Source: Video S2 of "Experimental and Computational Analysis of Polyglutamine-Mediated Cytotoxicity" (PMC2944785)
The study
The authors use fluorescent reporters in living cultured cells, together with stochastic computer modelling, to study how expanded polyglutamine protein, proteasome function, the stress kinase p38MAPK and reactive oxygen species relate to one another.

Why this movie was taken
It is the untreated condition, the reference for movies of drug-treated cells. Human U87MG glioblastoma cells were transiently transfected with one bicistronic construct encoding HttQ103-YFP (huntingtin fragment with 103 glutamines, fused to yellow fluorescent protein) and mRFPu, a red fluorescent protein carrying a degron. mRFPu is normally degraded quickly by the proteasome, so more red signal means less proteasomal degradation. Single panel, merged YFP (yellow) and RFP (red) channels, no brightfield, so cells without reporter signal are not seen. Widefield fluorescence, 10× objective, fixed exposures, one image every 10 min for about 24 h, starting 24 h after transfection. No clock or scale bar in the frames.

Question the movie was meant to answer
In individual untreated cells, how do the distribution of HttQ103-YFP, the level of the red reporter and cell shape behave over time, and is there any relation between them?

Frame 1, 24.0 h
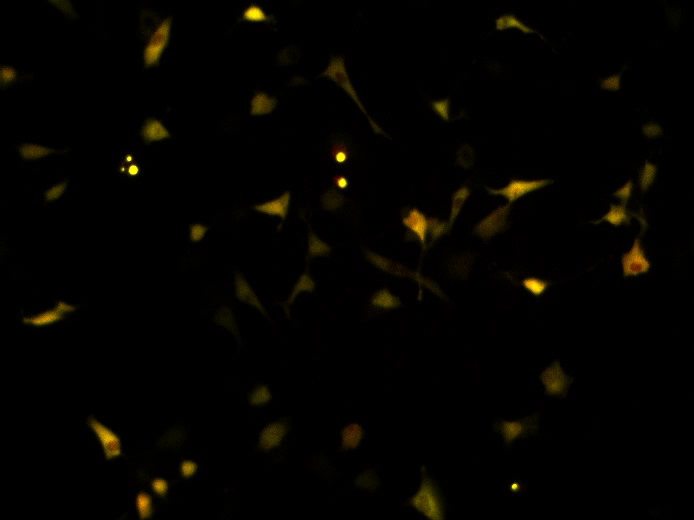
These glioblastoma cells each make two proteins from one transcript: HttQ103-YFP, a huntingtin fragment whose long glutamine tract makes it prone to aggregate, and mRFPu, whose degron normally sends it to the proteasome. Soluble HttQ103 can nucleate and then be drawn into an inclusion body, while mRFPu builds up when its synthesis outpaces its degradation. With no drug added, the movie tests whether aggregation, reporter build-up and changes in cell shape are linked within single cells.

At the start most expressing cells still hold HttQ103-YFP in soluble form, spread through spindle-shaped or triangular bodies and their thin processes. Expression varies widely, as expected from uneven plasmid uptake. In several cells the nucleus looks redder than the cytoplasm, probably because the huntingtin fragment is largely kept out of it while the small mRFPu enters.

A few cells have already aggregated. One has a large focus and two smaller ones, and others have a single focus, with almost no diffuse YFP left around them, which fits recruitment of the soluble pool. Two of these foci sit beside a faint red haze, so some mRFPu persists there. Since red also depends on expression level, one frame cannot show proteasome impairment or which change came first.

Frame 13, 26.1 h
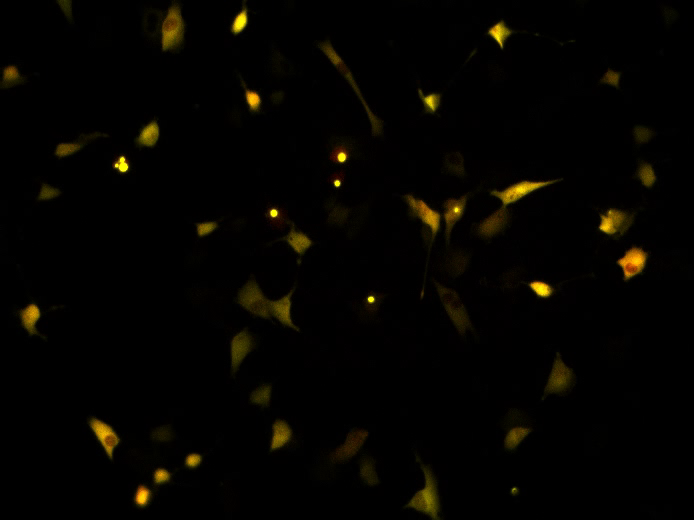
HttQ103-YFP is nucleating in one cell after another, and once a focus appears it rapidly drains the soluble pool. A triangular cell with even YFP at 24.7 h has a small focus by 25.0 h, and by 25.4 h its diffuse YFP is nearly gone. A second cell follows slightly later, and a third has just formed a focus at 26.1 h with much of its soluble protein still present. A slow, chance nucleation step followed by fast growth would explain this. Expression level alone does not set the timing, since these were dim to moderate cells while several brighter ones remain diffuse.

A faint mRFPu haze persists beside the first new focus, but the red in excess of YFP does not rise as the YFP clears. The haze is therefore unmasked rather than newly made, and does not show proteasome impairment.

Cells without foci keep crawling. One contracts into a compact body while its summed YFP grows by about 60% and its mRFPu roughly doubles, so it is accumulating both proteins, not just becoming thicker.

Not every inclusion is stable: the isolated focus near the lower edge fades from 25.4 h to a dim, hollow-looking spot, perhaps because its cell is dying or the focus is leaving the focal plane. In the cell with several foci, the inclusions have drawn together.

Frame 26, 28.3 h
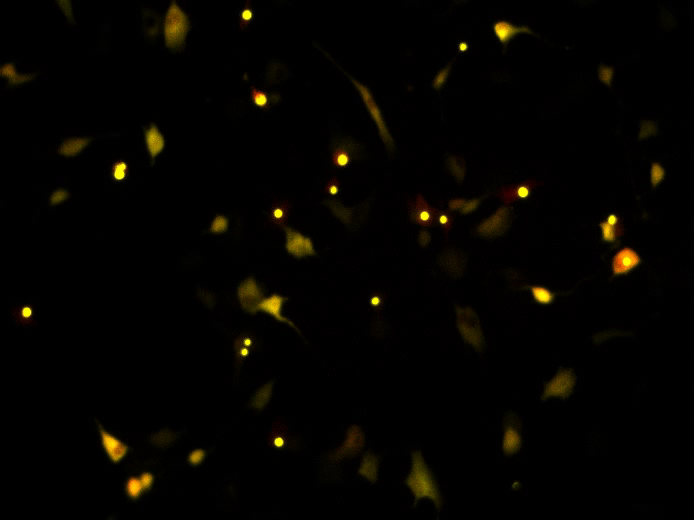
HttQ103-YFP aggregation has spread to about ten more cells, each showing a slow wait followed by rapid collapse of the soluble pool. The bright spindle-shaped cell is still fully diffuse at 27.1 h; a focus shows at 27.3 h, and one ten-minute frame later a single large inclusion has taken nearly all the diffuse YFP. A dimmer cell nucleates at two sites by 27.9 h and is drained by about 28.3 h, its pool split between two small foci. Inclusion size therefore seems to follow how much soluble protein was available.

The spindle cell's mRFPu outlines its body as soon as the YFP clears. The red in excess of YFP was already there at 27.1 h and does not rise with drainage, so the reporter was unmasked, and most of it stays outside the inclusion.

The cell with the strongest red signal was already red before its focus appeared at 28.3 h, but it was also rich in HttQ103-YFP. Shape gives no consistent warning: one cell retracts its long process over an hour before its focus appears, while the spindle cell stays extended.

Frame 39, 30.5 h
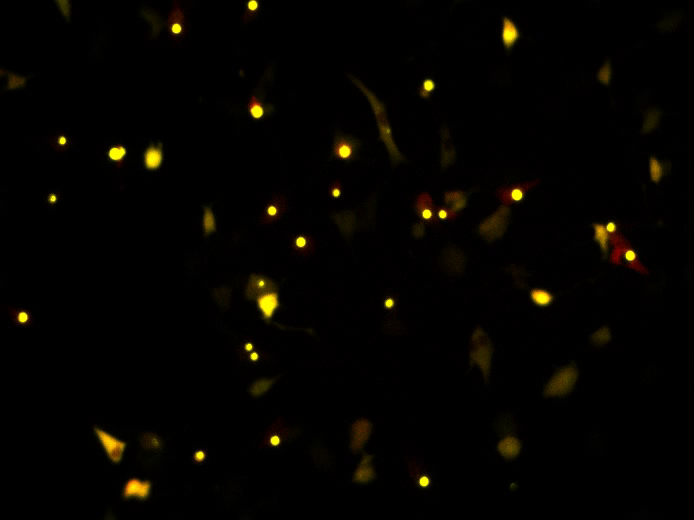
HttQ103-YFP keeps nucleating in cells of very different expression, and about nine more now hold foci. A blocky cell is diffuse at 28.6 h, has a focus with a faint remnant at 29.0 h, and is nearly drained by 29.5 h. Two dim cells end with small inclusions, again as expected from a smaller soluble pool. The long spindle cell and the dim cell touching a bright neighbour have only just nucleated, so most of their protein is still soluble.

The reddest cell loses its diffuse YFP by 28.6 h while compact, then spreads into an angular shape with its inclusion intact. Forming an inclusion therefore did not kill it at once. Its mRFPu persists for about two hours, long for a degron-tagged protein, so continued synthesis, slowed degradation or both must sustain it.

The bright neighbour is accumulating HttQ103-YFP without a visible focus: its summed signal rises by at least half, although it was dim at 24 h. Thickening alone should not change a cell's summed widefield signal, so synthesis is outrunning removal here, and high soluble protein is still not nucleating. Another bright cell rounds up with a smaller rise.

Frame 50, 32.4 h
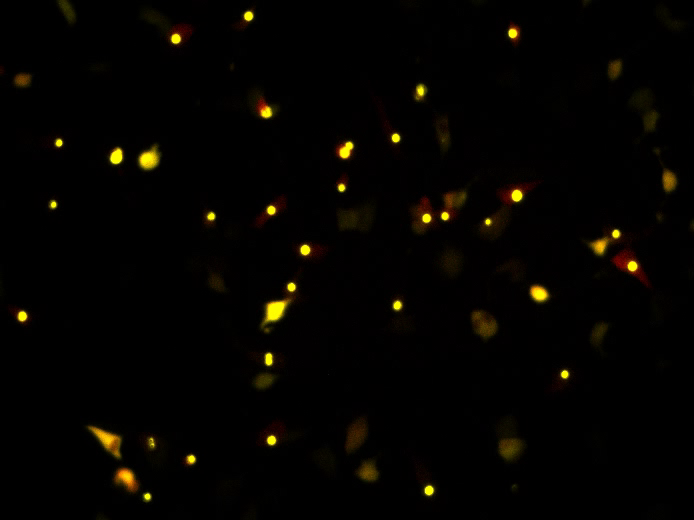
HttQ103-YFP continues to convert from soluble protein to inclusions at moments that differ from cell to cell. The long spindle cell, which had just nucleated at 30.5 h, is drained by 31.2 h and leaves a faint mRFPu outline along its process. A broad, dim cell has a focus by 31.5 h but keeps clear soluble YFP until at least 31.7 h, whereas the bright cell near the upper edge goes from diffuse to a single inclusion between 31.7 and 32.1 h. Growth may be faster where more protein is available, though two cells cannot establish this.

Beside one large inclusion, a second focus appears by 31.5 h and grows as the surrounding diffuse haze fades. That haze probably belonged to an overlapping neighbour, but late nucleation in the same cell is possible.

The brightest cell still has no visible focus and retracts its long process by 32.4 h. Another diffuse cell contracts by 31.5 h without aggregating, so retraction does not reliably signal imminent nucleation.

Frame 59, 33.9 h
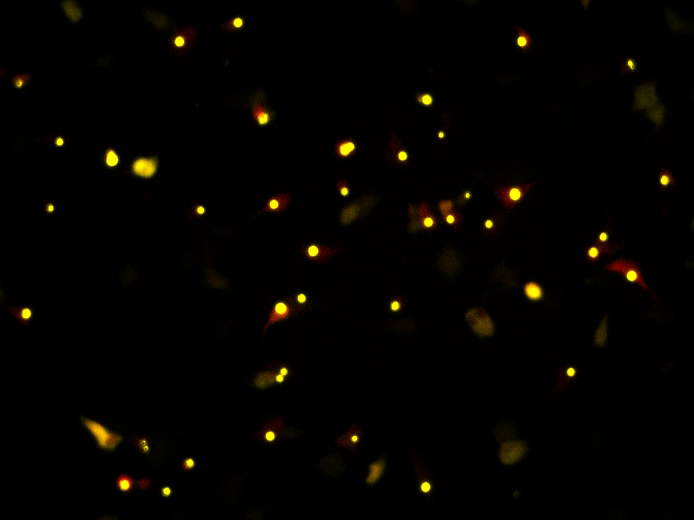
The brightest cell has finally nucleated. It began as a dim cell and kept its HttQ103-YFP soluble for almost ten hours while its summed YFP rose several-fold. It is fully diffuse at 33.8 h, and one ten-minute frame later a single large inclusion has drained the body and its trailing process. High soluble protein evidently does not force early nucleation, but it goes with very fast growth. Dimmer cells are slower: the broad, dim cell that nucleated by 31.5 h and the moderately expressing cell near the lower edge, whose focus appears at 33.4 h, each take about half an hour to clear.

About eight other cells also form foci. The triangular neighbour of the reddest cell nucleates by 32.9 h and is drained by 33.3 h.

mRFPu outlines the brightest cell as soon as YFP clears. This is again best read as unmasking, since its earlier signal was too saturated to measure the reporter. The reddest cell stays red and bends while keeping its inclusion, so it remains mobile more than five hours after aggregating. A rounded bright cell is still diffuse, so rounding does not require a visible inclusion.

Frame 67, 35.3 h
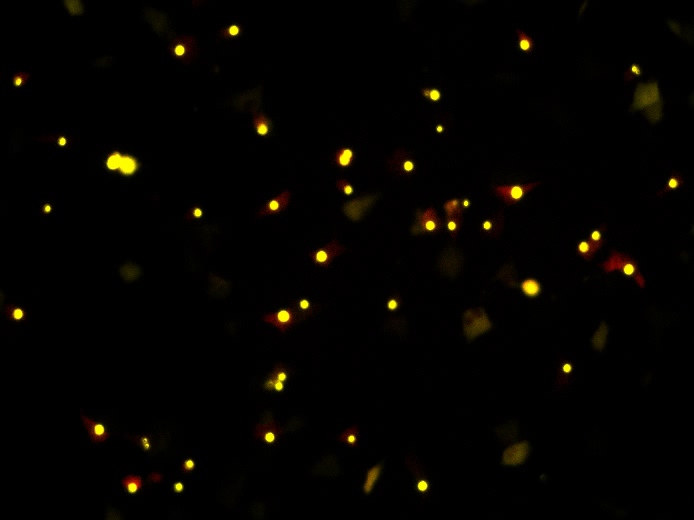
HttQ103-YFP aggregation continues, but only about two cells clearly convert in this interval, probably because fewer cells still hold a soluble pool. The bright triangular cell near the lower edge is fully diffuse at 34.1 h, yet by 34.5 h a single inclusion has drained it. Its mRFPu still outlines the body at 35.3 h, so little of that reporter seems to have been swept into the inclusion. The cell beside the paired foci loses its diffuse YFP more gradually and is left with a patchy remnant, perhaps because several small aggregates formed.

The brightest cell retracts its trailing process and puts out a new one on another side, so it still remodels its cytoskeleton more than an hour after aggregating. The reddest cell keeps both its inclusion and its mRFPu.

A very bright cell briefly spreads, then rounds up against its compact neighbour. It is now too saturated to distinguish thickening from aggregation. Several moderate and dim cells remain diffuse.

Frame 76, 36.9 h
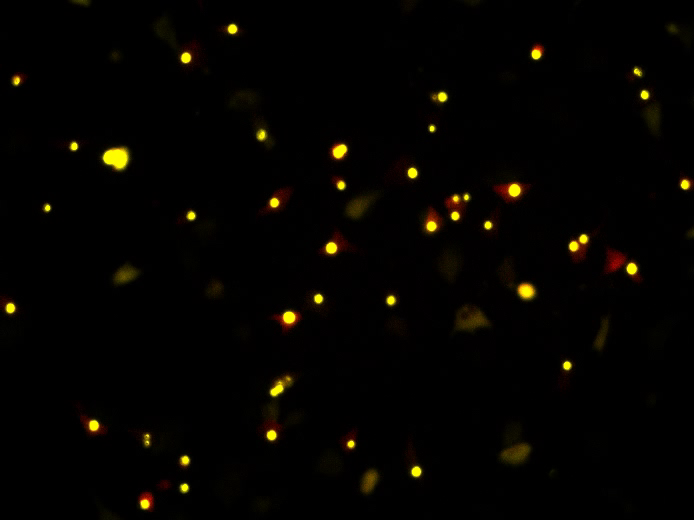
HttQ103-YFP is still nucleating, but slowly, with most of the remaining soluble protein in cells that have resisted aggregation so far. In the broad cell near the upper right, a small focus appears in diffuse YFP at 35.7 h and drains the cell over the next half hour, while its touching neighbour stays diffuse. That contrast again fits nucleation as a cell-by-cell event.

Some cells that aggregated hours ago are gaining mRFPu. In the former bright spindle cell it is now nearly twice its level just after drainage at 27.9 h, while the cell stays spread. Unmasking cannot explain a rise this late; continued synthesis, slowed degradation or both could.

Inclusions also draw together: two foci near the centre press into a single lobed body, probably through contact rather than fusion of solid aggregates.

One inclusion-bearing cell toward the upper left is probably dying. Its mRFPu falls by about half and its focus becomes irregular, and the brightfield version of this field shows a shrunken, bright-edged body there.

A dim cell at left more than doubles its summed YFP as it elongates, so synthesis continues without aggregation. Near the lower edge, a diffuse spindle cell becomes oval, again without a visible focus. The reddest cell keeps its mRFPu.

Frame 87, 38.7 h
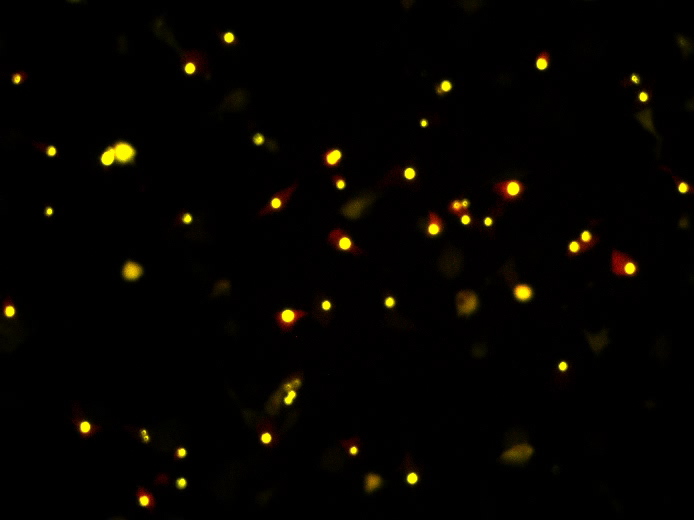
HttQ103-YFP aggregation has nearly paused: no cell clearly converts here, and several moderate or dim cells stay diffuse. Either the remaining cells nucleate slowly, or 1.8 hours is too short to catch another rare event.

The cell at left rounds by 37.7 h and roughly doubles its summed YFP by 38.7 h without a focus. That is accumulation of soluble protein, not just a thicker body. A broad triangular cell pulls in its corners by 37.5 h and is rounded by 38.7 h, with only a small gain in summed YFP, so thickening explains most of its brightening. Stress or entry into mitosis could explain the rounding, but neither cell divides here. A faint spindle cell at right does the opposite, spreading into a dimmer, angular shape.

mRFPu keeps rising in inclusion-bearing cells. In one central cell that goes from triangular to compact, the summed reporter grows by about a quarter, and is now about three times its level at 29.5 h. Shape change cannot produce that, so synthesis exceeds degradation there, although slowed degradation is not proved.

The very bright touching pair separates into two distinct lobes but stays in contact. The reddest cell keeps its mRFPu.

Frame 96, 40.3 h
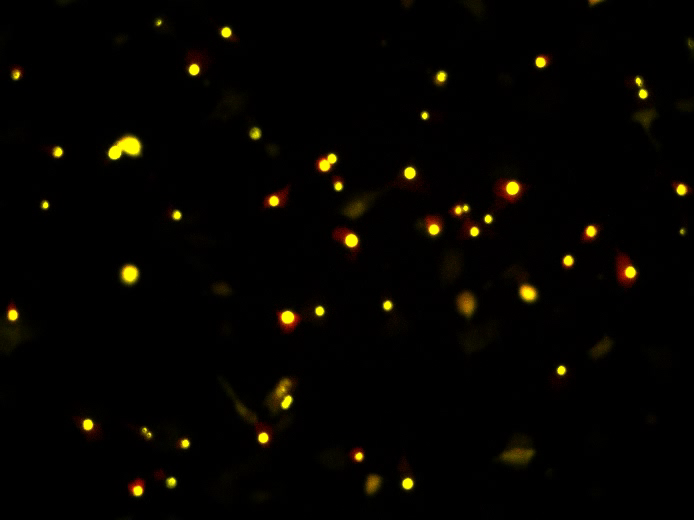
HttQ103-YFP nucleation resumes at a low rate, so the previous pause probably reflected rare, chance events rather than an end to aggregation. Two dim cells convert: one at the right edge shows a small focus by about 39.8 h, and an elongated cell near the upper left has a clear one by 40.1 h, with its faint soluble YFP largely gone by 40.3 h. Their tiny inclusions again suit a small soluble pool.

The rounded cell at left becomes a compact sphere while its summed YFP climbs by at least another third. It is still loading up with huntingtin, so contraction alone cannot explain the brightening; near saturation, an early aggregate inside could be hidden.

Two touching inclusions above the centre separate again, so contact without true fusion fits better, though overlapping cells are possible. At right, neighbouring inclusion-bearing cells move apart, and two others retract processes while keeping mRFPu. A dim cell meanwhile extends a long process without aggregating. Shape change therefore still does not track aggregation. The very bright pair remains in contact.

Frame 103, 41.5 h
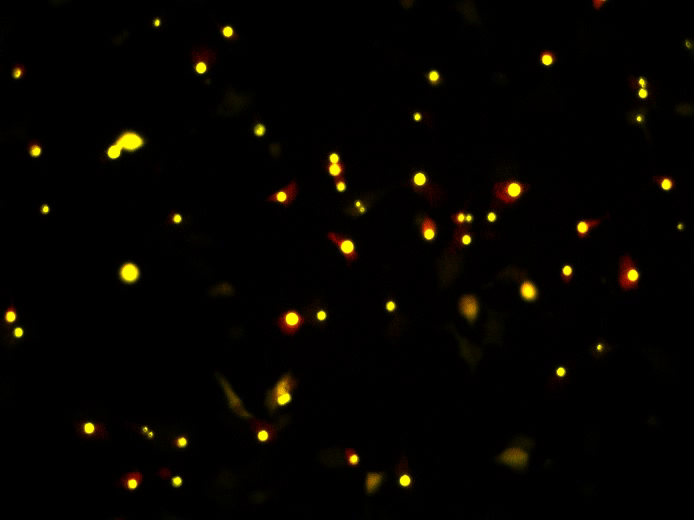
HttQ103-YFP nucleation picks up again, and four dim cells that had stayed soluble for as long as they were in view convert within about an hour. The pale elongated cell near the centre shows two faint foci by 40.8 h, which brighten as its diffuse YFP drains, so two seeds share one small pool. The dim cell at the left edge, which had spread into view only about three hours earlier, is still diffuse at 40.8 h but holds a single focus by 41.1 h. The triangular and oval cells at right gain small foci over the same period. Such clustering could be chance; slow protein accumulation may also raise each cell's odds of nucleating.

None of these four shows a clear mRFPu rise, as expected from low expression. A cell cut off by the upper edge turns from mixed signal to mostly mRFPu, probably unmasked by an inclusion forming out of view.

The broad cell near the lower edge changes shape yet stays diffuse, as do several brighter cells, so brightness still does not predict timing. Inclusion-bearing cells keep reshaping and retain mRFPu.

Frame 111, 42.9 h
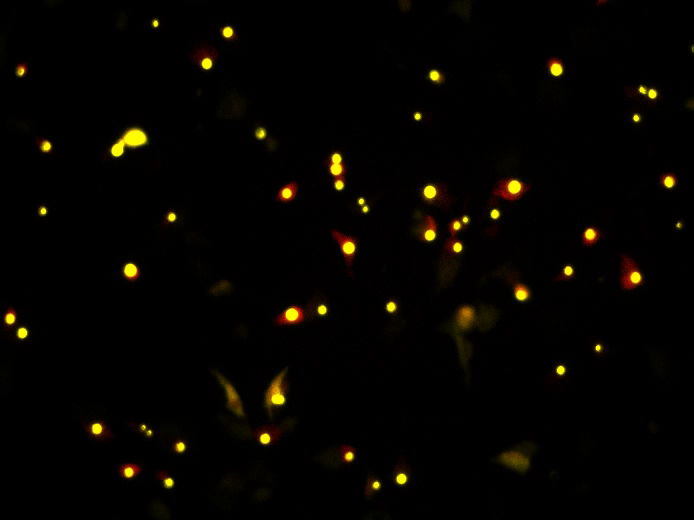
HttQ103-YFP now aggregates in cells that had already rounded up. The compact sphere at left, rounded since about 37.7 h, is still swollen with YFP at 41.5 h, having built up several times the summed signal it had before rounding. From 41.7 to 42.0 h its signal condenses into a smaller, sharp inclusion with an mRFPu rim, so most of that huntingtin had been soluble. A rounded cell at right follows, with a focus by 42.7 h and its body largely drained by 42.9 h.

Here rounding precedes aggregation, perhaps because accumulating protein drives both, or because stress does. However, a neighbouring rounded cell stays round and diffuse with steady YFP, and the blocky cell at the lower edge nucleates around 42.3 h without becoming a sphere first.

mRFPu appears as the YFP clears, again consistent with unmasking; in the rounded cell at right its excess over YFP does not change. One inclusion-bearing cell at right retracts its process, gathering its mRFPu into a brighter rim, so that brightening need not mean slower degradation.

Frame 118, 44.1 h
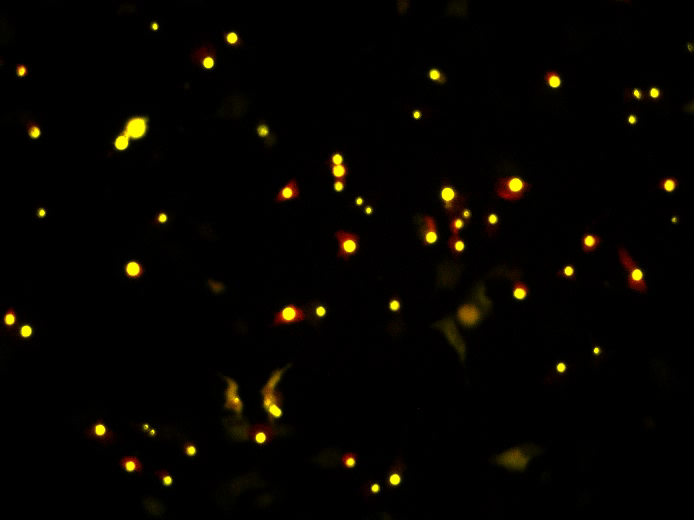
HttQ103-YFP is starting to aggregate in one of the last well-lit diffuse cells. The left of two slender spindle cells in the lower part of the field shortens and bends from about 43.2 h, while its YFP and its mRFPu each climb by roughly 40%. By 44.1 h it holds a small focus, with most of its YFP still soluble. Both products of the shared transcript rise together here, so faster synthesis explains the mRFPu gain before aggregation as well as slower degradation would. Its neighbour keeps a diffuse, increasingly patchy body beside a large focus for over an hour, much slower than the usual drainage. The focus may therefore belong to an overlapping cell, or several aggregates may be sharing the pool.

The smaller member of the very bright pair is the cell that already held several foci at the start. Its larger partner now has a rounder core with a dimmer rim, but saturation hides whether its protein is condensing or the cell is contracting.

Aggregated cells stay active: one near the centre travels with its inclusion, another retracts its processes into a compact body with brighter mRFPu, and one at right stretches out. The rounded cell between dim neighbours and the broad cell near the lower edge remain diffuse, so rounding still does not dictate nucleation.

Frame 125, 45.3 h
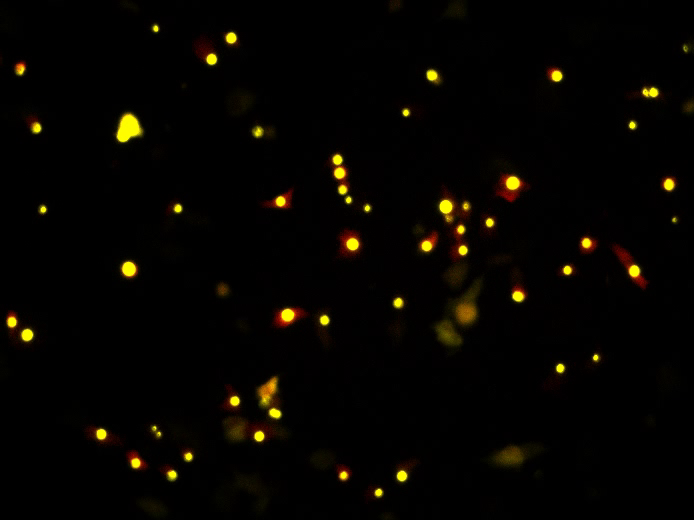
HttQ103-YFP finishes condensing in the left spindle cell with striking speed: the small focus of 44.1 h has become a single inclusion by 44.2 h, with almost no diffuse YFP left. The mRFPu outline that remains is no stronger than the reporter already present before drainage, which fits unmasking. Growth, once seeded, can thus be far quicker than the wait for nucleation.

Its right-hand neighbour retracts its long process into a blocky body but stays patchily diffuse. The large focus beside it now looks more separate and still does not drain it, which strengthens the overlapping-cell explanation.

No other cell clearly converts. A dim triangular cell near the centre pulls in its tail and brightens slightly without a focus, and the rounded cell touching it stays diffuse.

In the very bright pair, the cells press together and the larger outline broadens, which a solid inclusion should not do, so much of that cell's protein may still be soluble. Inclusion-bearing cells still remodel: one at right straightens and keeps its mRFPu.

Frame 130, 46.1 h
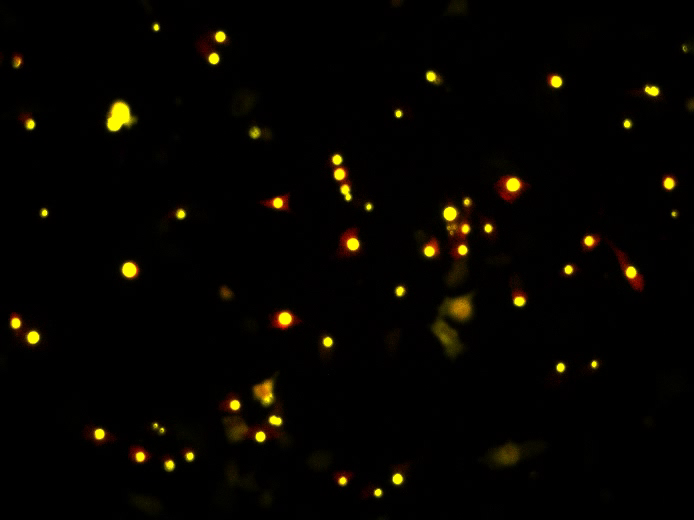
HttQ103-YFP aggregation pauses again: no cell clearly converts, and the few cells still holding soluble protein keep it. The flat diffuse cells near the centre reshape freely. One spreads from a compact shape into an angular body by 46.1 h, while the other draws in the long arm it had extended past the rounded cell lying over it. Neither shows a focus, and the rounded cell itself stays round and diffuse. The broad cell near the lower edge also stays diffuse. Remodelling is therefore still not enough to trigger nucleation, though this interval is short for a rare event.

Cells with inclusions remain active. One below the centre crawls away from its neighbour with its inclusion, most of the way by 45.6 h. That neighbour draws in its processes and gathers its mRFPu into a tighter rim, which redistribution explains without slower degradation. The slender cell at right narrows at its rear and keeps its mRFPu, as does the reddest cell.

Two foci near the upper right come together, probably by contact. The very bright pair shifts together and its larger member looks rounder, but saturation still hides whether its protein has condensed.

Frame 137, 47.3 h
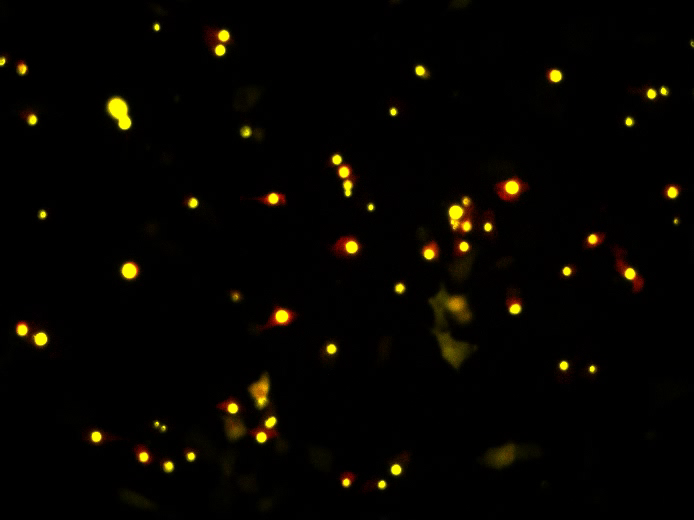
HttQ103-YFP gathers into a spot in one more low expresser, left of centre. Its summed YFP hardly changes from 46.1 h, but the signal becomes a small focus in a fainter haze by 47.3 h, so existing protein is being redistributed. This may be late nucleation from a small pool. However, brightfield of the same field shows the cell already as a small, bright-edged body before this, so it may be concentrating as it dies.

The rounded diffuse cell near the centre abruptly changes after about nine hours as a ball: between 46.5 and 46.6 h it breaks into two or more lobes, still without a focus. In brightfield the lobes are irregular and bright-edged, so blebbing death and a long-delayed division are both possible. Its flat neighbours remodel without aggregating. The lower one spreads into a broad triangle from about 46.6 h, and a thin arm now runs up beside the lobed cell. Active spreading is therefore compatible with soluble HttQ103.

The two foci near the upper right part again, so they had only touched and may belong to separate cells. The very bright pair loses its last visible haze and swivels as two smooth, round bodies, which makes inclusions more likely, though saturated rounded cells could look alike.

Other inclusion-bearing cells still move: the slender one at right bends and shortens while keeping its mRFPu, and one left of centre extends a process.

